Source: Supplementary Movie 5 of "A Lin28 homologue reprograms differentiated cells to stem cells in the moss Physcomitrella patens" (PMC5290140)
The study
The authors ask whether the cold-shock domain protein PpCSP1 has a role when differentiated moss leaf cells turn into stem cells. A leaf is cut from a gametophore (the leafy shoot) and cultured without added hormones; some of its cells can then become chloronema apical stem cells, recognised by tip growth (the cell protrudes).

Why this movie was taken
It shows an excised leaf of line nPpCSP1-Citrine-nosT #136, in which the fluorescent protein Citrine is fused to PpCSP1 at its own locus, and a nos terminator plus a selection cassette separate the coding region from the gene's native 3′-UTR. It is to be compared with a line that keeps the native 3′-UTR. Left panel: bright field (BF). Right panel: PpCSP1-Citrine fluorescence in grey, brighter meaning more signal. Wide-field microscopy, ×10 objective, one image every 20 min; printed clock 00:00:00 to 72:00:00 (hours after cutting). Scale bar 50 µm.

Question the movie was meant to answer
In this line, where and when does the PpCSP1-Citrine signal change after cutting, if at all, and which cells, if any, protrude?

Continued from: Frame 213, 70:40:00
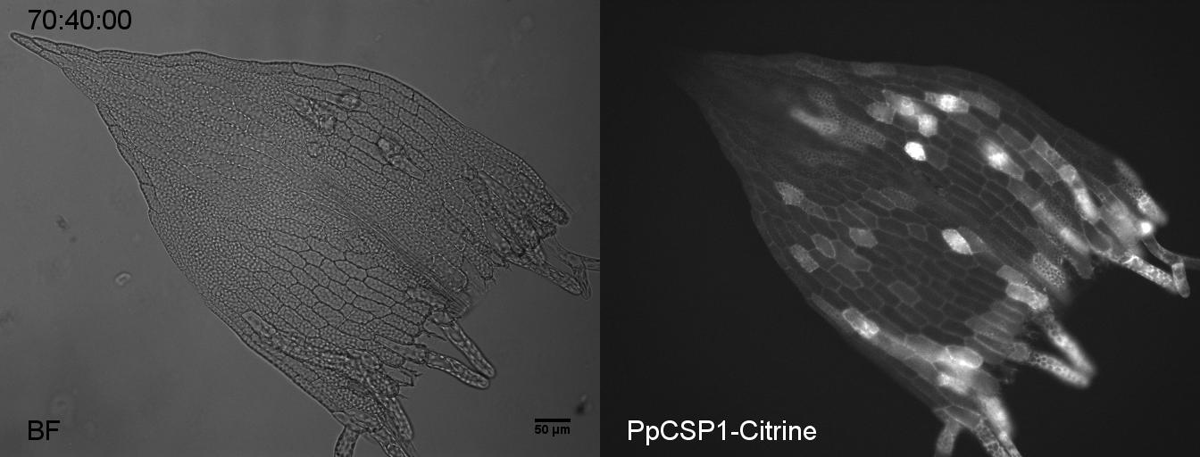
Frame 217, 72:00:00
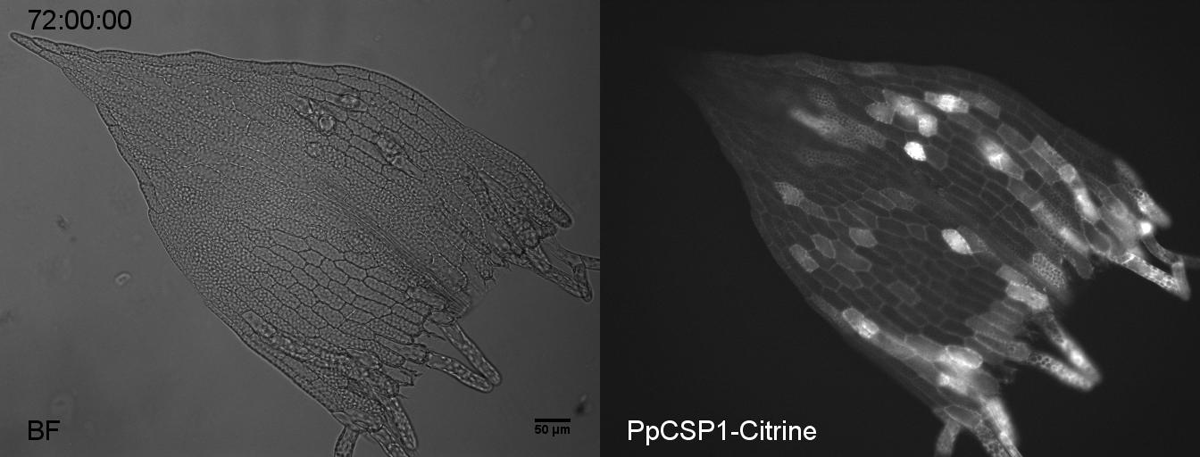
The converted cells end the movie still tip-growing. Beside the midrib, the faster edge filament advances by roughly 10 µm in these 80 minutes, at or slightly above its earlier rate, and the young outgrowth at the pioneer's corner also lengthens. PpCSP1-Citrine stays concentrated toward the faster filament's tip while the stretch behind dims further, consistent with cytoplasm following the tip. The boundary at the base of the pioneer's side branch persists, and no further cell visibly protrudes.

Over 72 h, this line accumulated PpCSP1-Citrine from about 13-14 h, at the cut and in scattered interior cells. The first protrusions began at about 32-33 h, one in a cut-exposed notch and one a few rows inside, and cleared the cut from about 37-38 h; brief clouds of signal, some followed by a visible wall, show converted cells dividing. Yet the bright mid-blade cell remains flat and the small dome stalled, so accumulation usually precedes conversion without guaranteeing it. In the companion leaf with the native 3′-UTR, strong signal and filaments stayed at the cut for all 72 h. Losing that sequence therefore probably permits the interior accumulation and conversion, subject to one leaf per line; the reporter alone does not show that PpCSP1 causes conversion.

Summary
The cut moss leaf returns some differentiated photosynthetic cells to a stem-cell state, and Citrine at the native locus reports how much PpCSP1 fusion each cell holds. Signal is weak at time zero and rises slowly and broadly by about 10 h. From 13-14 h many cells at the cut, and scattered interior cells, accumulate it. By 27-35 h neighbours have sorted into rich and poor states: many wound-proximal cells and some interior ones keep gaining protein while others fade.

The first outgrowths begin at about 32-33 h, from a cell in a notch of the cut and from one a few rows behind it. The notch cell's filament clears the edge at about 37-38 h and elongates at 6-7 µm per hour; a second edge filament starts at about 39 h, and many more edge and interior cells follow, mostly from about 48 h. From 33 h onward, converting cells show brief compact clouds of PpCSP1-Citrine, 20-60 minutes long, that mark probable divisions; in some filaments a cross-wall follows, and the pioneer makes a side branch from about 62 h. Most blade cells stay flat and dim. Overall abundance probably reflects a slow balance of synthesis and turnover, on which these rapid clouds are superimposed.

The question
The movie clearly answers where and when signal changes in this line. PpCSP1-Citrine rises at the cut and in scattered interior cells on both sides of the midrib (18:20 against 00:00), then becomes strongly cell-specific (35:00). Protruding cells come mainly from bright cells at the cut and a few rows behind it, but also from interior cells toward the tip (62:00, 72:00). Some bright cells never protrude.

In the companion leaf that keeps the native 3′-UTR, the slow early rise is similar, but strong accumulation and filaments stay at the cut for 72 h. Loss of the native 3′-UTR therefore probably permits the interior accumulation and conversion, with the caveats of one leaf per line and display scales that may differ. This reporter does not show that PpCSP1 drives conversion; it shows that accumulation usually precedes it.

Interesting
1. Several outgrowths behind the cut extend toward it, and one cell concentrated signal at its cut-facing end beforehand, but one interior dome extends toward the leaf tip. Leaf cells may retain a polar axis without a fixed direction, perhaps linked to auxin. Unsure; few cells. Test: measure angles in leaves cut at different orientations, with and without auxin-transport inhibitors.

2. Neighbouring cells reach opposite PpCSP1 levels, and some cells fade after rising. This suggests a reversible, cell-by-cell switch. Sure of the pattern, unsure of the mechanism. Test: pair a transcriptional reporter with photoconvertible PpCSP1 to separate synthesis from turnover.

3. One bright mid-blade cell stays flat and one dome stalls, while a patch a few rows behind the cut never brightens. In other work, reprogramming moss leaf cells inhibit their neighbours [PMC5432521], which could hold such cells back. Moderately sure; 72 h may be too short. Test: film longer, add a cell-cycle reporter, and laser-ablate neighbouring converted cells.

4. PpCSP1-Citrine gathers into a compact cloud at probable divisions, and once into a line across a filament. The protein may collect where the new wall is built, or simply fill the denser cytoplasm there. Sure of the clouds, unsure of their meaning. Test: image with microtubule and free cytoplasmic markers every minute.

